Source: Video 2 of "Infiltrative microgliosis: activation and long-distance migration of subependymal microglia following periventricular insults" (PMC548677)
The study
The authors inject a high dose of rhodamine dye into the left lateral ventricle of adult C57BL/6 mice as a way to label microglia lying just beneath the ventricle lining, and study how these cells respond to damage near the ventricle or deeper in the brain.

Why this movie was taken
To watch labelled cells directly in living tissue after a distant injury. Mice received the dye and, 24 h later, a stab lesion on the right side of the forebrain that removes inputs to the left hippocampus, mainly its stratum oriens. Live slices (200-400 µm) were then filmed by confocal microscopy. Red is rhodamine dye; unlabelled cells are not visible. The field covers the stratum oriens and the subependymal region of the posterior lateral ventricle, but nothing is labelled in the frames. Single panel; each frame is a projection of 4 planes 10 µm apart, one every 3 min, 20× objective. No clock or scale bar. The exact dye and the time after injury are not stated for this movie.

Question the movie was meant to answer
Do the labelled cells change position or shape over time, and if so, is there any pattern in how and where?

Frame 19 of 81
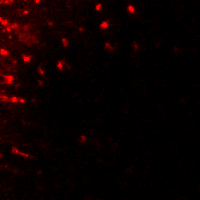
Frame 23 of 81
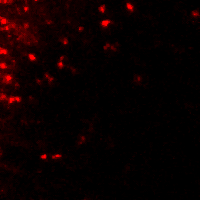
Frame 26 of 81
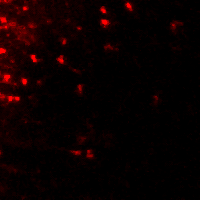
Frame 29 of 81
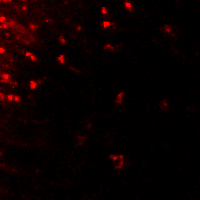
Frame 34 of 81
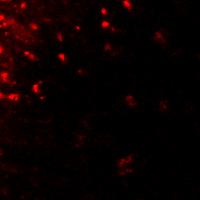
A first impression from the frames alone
Separate cells run fast together and slow within the same few frames. Seen: the solitary edge cell and the tandem swellings, roughly ten body widths apart, advance in parallel with similar step sizes from about frame 23 to 28. Both slow sharply around frames 28-30. In the same window the fast dim far cell stops and later turns back, and the entrant, which travels the opposite way, also slows. The notes describe independent starts and stops, so a shared stop among cells with different headings is unexplained. Inference: a brief tissue-wide change, such as a purine or calcium signal, oxygen, temperature or light dose, may gate motility while local cues set direction. The dull alternative is uneven frame timing, because dropped frames would make all cells seem to speed up together.

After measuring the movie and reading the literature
Few migrating microglia overlap; no shared stop found
In one living brain slice a handful of immune cells dash at overlapping times, but their stops are spread over several frames and the other cells we could measure show no matching change, so a shared stop-go signal is not supported.

What cannot be tested comes first: the movie has no timestamps and no calcium, ATP, oxygen or temperature signal, so no cause of starting or stopping can be checked, and it is one slice.

Dye-labelled microglia leave the ventricular border in abrupt dashes separated by long rests. The first reader saw four run together around frames 23-28 and stop together, and suggested a tissue-wide signal.

The dashes are real. The edge cell covers about 15 px per frame for four frames and the tandem cell 8-16 px over seven; both are nearly still by frame 32. The far cell also stops and later creeps back. A single shared stop is not there: the far cell and the entrant make their last fast step at frame 25, the tandem cell at 28, the edge cell at 29. So 2 of 4 stop within one frame of each other. Their speeds are unrelated during the run (r=0.07), although the tandem and far cells, and the far cell and entrant, do correlate (0.55 each, eight points).

A gate should reach other cells. Four of four cells that ran earlier stay parked (largest step 1.8 px). Ventricular-zone motion, with the named cells masked, does not rise and is unrelated to theirs. Automatic tracks show clumped speeds, but without the named cells this disappears at 3 of 4 settings, and no setting shows a rise in the window. The fourth setting's residual lies at frames 33, 42 and 46. The test has limits: only 14 of 28 remaining mobile tracks exist in the window, and a two-fold change would be borderline (p=0.055), a three-fold change clear. Another cell dashes alone at frames 57-64.

Five of ten tracked stops fall within six frames. That is significant against uniform timing (p about 0.01-0.02) but not once the busy early part is allowed for (p=0.13-0.23).

Deleting a frame artificially makes a jump in apparent motion that no step in the masked motion shows; drift is below 0.3 px per frame. Two of two tat-injection movies show no shared speed change, though an imposed one strongly raised the statistic; they are a different model.

Figure 4a of the source paper shows the same episode (about frames 16, 21, 26, 31) and 4b its paths, with no claim about timing; Figures 3 and 5 add none. Intermittent dashing of reactive microglia in slices is already described.

The best reading is independent stop-and-go migration with overlapping runs (about 80%). A local link between the edge and tandem cells, or a gate acting only on moving cells, cannot be excluded, but nothing here requires it.

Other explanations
1. Dropped frames or uneven timing near 23-28 (about 4%). Deleting one frame lifts ventricular-zone change from 560-702 to 738-959 per step and whole-field change from about 1780 to 2400. No single step shows this in the named-cell-masked motion or in patches K, haze and empty field; isolated bumps in G and H are single-patch. A, B and C peak in different frames (27, 24, 25). Without timestamps, mild or uniform mis-spacing cannot be excluded. 
2. Drift or focus (about 1%): drift 0.1-0.3 px/frame, fading by about frame 28, against runs of 10-16. The coincidence in time is noted; it cannot create the runs. 
3. Tissue-wide gate by purine, calcium, oxygen, heat or light (about 5%): 4 of 4 parked cells and the remaining tracks show no response, but the test only detects about 2-3-fold changes, and a gate affecting only already-moving cells is not excluded. 
4. Local signal shared by A and B (about 5%): one pair, untestable here. 
5. Other or mixed, including decline of motility after slicing (about 5%): whole-field change falls after about frame 30; compatible with the best explanation.

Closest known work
PMC548677 (opened): same movie and episode; directed migration, no timing claim. 
PMC12782555 (opened, passages; nearest for the behaviour): reactive myeloid cells in prion-mouse slices extend a process, translocate and pause at neurons; same stop-and-go, different disease, slower (13-19 um/h), no shared timing in the passages read. 
PMC3082564 (opened, passages): rat hippocampal slice microglia move in Levy flights; network activity changes how many move far, hours later; no minute-scale shared stop in the passages read. 
PMC6299091 (search opening only): synchronized calcium oscillations in feather mesenchyme; the proposed mechanism in another tissue. 
PMC10499792 (search opening only): actin waves synchronise speed of confined cells. 
Left as new: nothing established; only an overlap of runs in one slice. Seven searches found no synchronous stopping of microglia in slices.

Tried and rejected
Whole-field block synchrony: r=0.011, p=0.25, but the dropped-frame control barely moves it (0.035), so not counted as evidence. Circular-shift correlations of whole tracks: high but dominated by single-run overlap. Uniform null for stops: significant, but rejected as main null because 9 of 10 tracked runs end before frame 31. Threshold-10 tracks: residual followed up; it lies at frames 33, 42, 46, with 8-16 px jumps mostly in the crowded ventricular zone, which I take as likely linking errors (not verified cell by cell). First automatic track of A failed and was replaced by hand-seeded centroids. M was located by hand, so its steps are coarse. No um/h is given because scale and interval are insecure.

